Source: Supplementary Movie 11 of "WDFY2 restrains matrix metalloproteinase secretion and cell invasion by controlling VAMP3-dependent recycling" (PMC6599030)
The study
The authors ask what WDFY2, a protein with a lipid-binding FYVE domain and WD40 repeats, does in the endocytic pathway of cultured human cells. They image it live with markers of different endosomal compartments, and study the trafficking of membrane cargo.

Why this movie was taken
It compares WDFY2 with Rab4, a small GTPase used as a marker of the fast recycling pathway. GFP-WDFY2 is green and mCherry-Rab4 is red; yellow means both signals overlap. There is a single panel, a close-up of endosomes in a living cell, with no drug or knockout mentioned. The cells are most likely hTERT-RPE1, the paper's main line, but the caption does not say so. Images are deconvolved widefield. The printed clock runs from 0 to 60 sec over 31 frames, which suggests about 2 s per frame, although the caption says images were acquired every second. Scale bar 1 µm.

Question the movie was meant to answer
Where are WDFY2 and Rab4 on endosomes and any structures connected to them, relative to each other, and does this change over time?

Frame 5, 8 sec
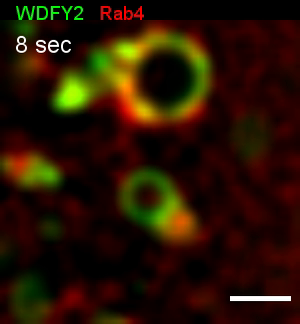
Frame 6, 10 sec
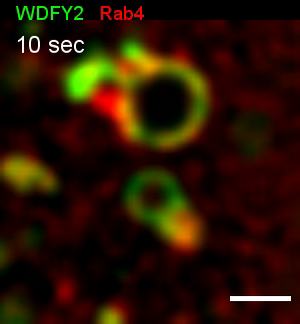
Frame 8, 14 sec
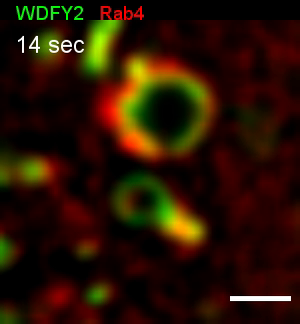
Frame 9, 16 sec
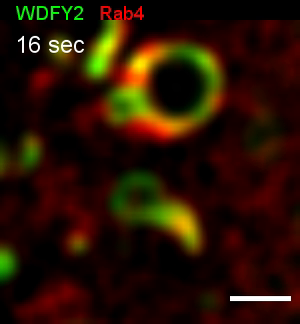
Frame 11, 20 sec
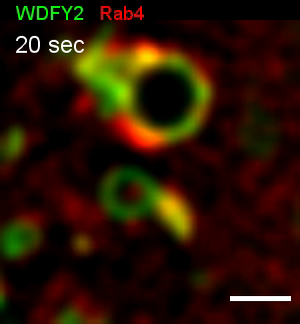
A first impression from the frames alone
A seemingly released tubule is met again by a new bud from the same vacuole. Seen: the curved arm present at 10 s is gone at 12-16 s, leaving a dark gap. At 16 s a faintly hollow WDFY2 bud stands on the flank. At 18 s it touches the near end of the tubule, which has hardly moved, and by 20 s WDFY2 runs unbroken from rim to tubule. Known: endosomal tubules can collapse back instead of undergoing fission. Inference: either a thin tether survived, or the vacuole recaptured its own carrier by docking or fusion. Recapture would make release reversible and is rarely considered in recycling.

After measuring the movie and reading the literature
Tubule seems to leave vacuole, then rejoin
In one movie a bright membrane tube beside a large endosome looks cut off for about six seconds and then looks joined again, but the images cannot show whether it was truly cut and recaptured, stayed attached by an unseen neck, or simply lay nearby.

What cannot be settled comes first. Deciding between release and recapture needs depth, a lumen dye or a scission marker, and this single-plane movie has none. The one test I could run for a hidden neck did not clearly find one.

Recycling tubules are usually described as growing from an endosome and then being cut or shrinking back. In this movie, 1 tubule on 1 vacuole looks cut and then joined again. At 10 s a WDFY2-bright arm links it to the vacuole, with a weakest point of 104 grey levels. At 12, 14 and 16 s this falls to 22, 24 and 16 across gaps of 0.27-0.38 µm. At 18 s it is 96 and stays near that. A hollow bud stands on the flank at 16 s and meets the tubule tip at 18 s. That is seen. The vacuole itself moves about 0.4 µm between 14 and 16 s, and the tubule's far end reaches or fades toward the cropped edge.

Is there a neck in the gap? A simple blur estimate suggested so at 12-14 s. Real, unconnected neighbours weaken this: 12-19 levels at similar spacing, leaving an excess of about 8 at 12 s, little at 14 s and none at 16 s. A bare or out-of-focus neck remains possible. Afterwards the tubule loops against the vacuole and becomes a knob, as a retracting tubule would.

One other tubule in the movie, on the small endosome, also parts and meets again: 0 at 50 s, 48 at 54 s, 8 at 58 s, 47 at 60 s. Elsewhere, 0 of 5 opened movies show a clear separate-and-rejoin. Movie 7 is suggestive. In Movie 9 one neck thins to 44-47 and recovers without reaching background. Movie 1, seen in full, has none. Movies 3 and 10 were viewed too coarsely.

The paper uses this recording to show Rab4 on WDFY2 tubules. Supplementary Fig. 6a crops the event out. Fig. 4d shows a tubule pinching off, without return. The nearest published result I opened is FERARI kiss-and-run, in which recycling vesicles fuse reversibly with sorting endosomes. What would be left as new is a tubule rejoining its own parent.

My judgement, inferred: hidden neck or retraction 50%, contact or overlap 27%, true recapture 18%, artefact 5%. For this movie, a visible gap is not proof of fission, nor is renewed contact proof of fusion.

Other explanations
1. Contact or optical overlap of a separate carrier or crossing tubule with a new bud, without continuity: about 27%. For: both bodies move about 0.4 µm in 2 s; far end cropped; identity from 10 to 12 s is assumed across a jump and turn; no membrane exchange is measured. Against: joined at 6-10 s and stays joined for at least 20 s afterwards.
2. True scission, then docking and fusion with the same vacuole (recapture): about 18%. For: three consecutive frames with a resolved gap, the last with no more signal than an unconnected pair; a hollow bud meets the tip; a second tubule in the movie reaches 0 at 50 s and meets its endosome again. Against: no lumen dye, scission marker or depth; necks here can be very dim.
3. Processing or display artefact: about 5%. Green is clipped to 0 and deconvolution is nonlinear, but the dip is 4-6 fold over three frames and frames are not repeated.

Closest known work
Nearest, opened: PMC9359993, FERARI kiss-and-run. Rab11- and Rab5-positive vesicles dock on, exchange cargo with and leave SNX1 sorting endosomes in worms and HeLa, with residence times in 4 s steps in HeLa. Same: reversible fusion of carriers with sorting endosomes. Left as new, if real: a Rab4/WDFY2 tubule rejoining the very vacuole it seemed to leave.
PMC3091875 (passages opened): fission of tubular endosomes triggers maturation. Same: tubule fission. Differs: no rejoining found.
PMC7156633 (passages opened): early endosomes in dendritic cells show fusion and fission, and tubules fail to detach without kinesin-1. Same: live fusion/fission and non-detaching tubules. Differs: no recapture of its own tubule found.
PMC5412567 (ER contacts and tubule fission) appeared in searches and was not opened.

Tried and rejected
- Residual green in the gap as proof of a tether: rejected after the neighbour control. Excess about 8 at 12 s, little at 14 s, none at 16 s. An earlier control with half-maximum gaps looked better for a tether (most 0-3, one 13 at 29 px), but its dimmer partners made it a weaker comparison.
- Rab4 as an independent tracer: red along the nearest path is at least 37, 46 and 74 at 12, 14 and 16 s against a cytosolic 95th percentile of 57-65. Only 16 s is above background and Rab4-rich rim is adjacent, so not decisive.
- Splicing, bleaching, clock text: not supported as causes.
- Link outside the crop: cannot be tested.

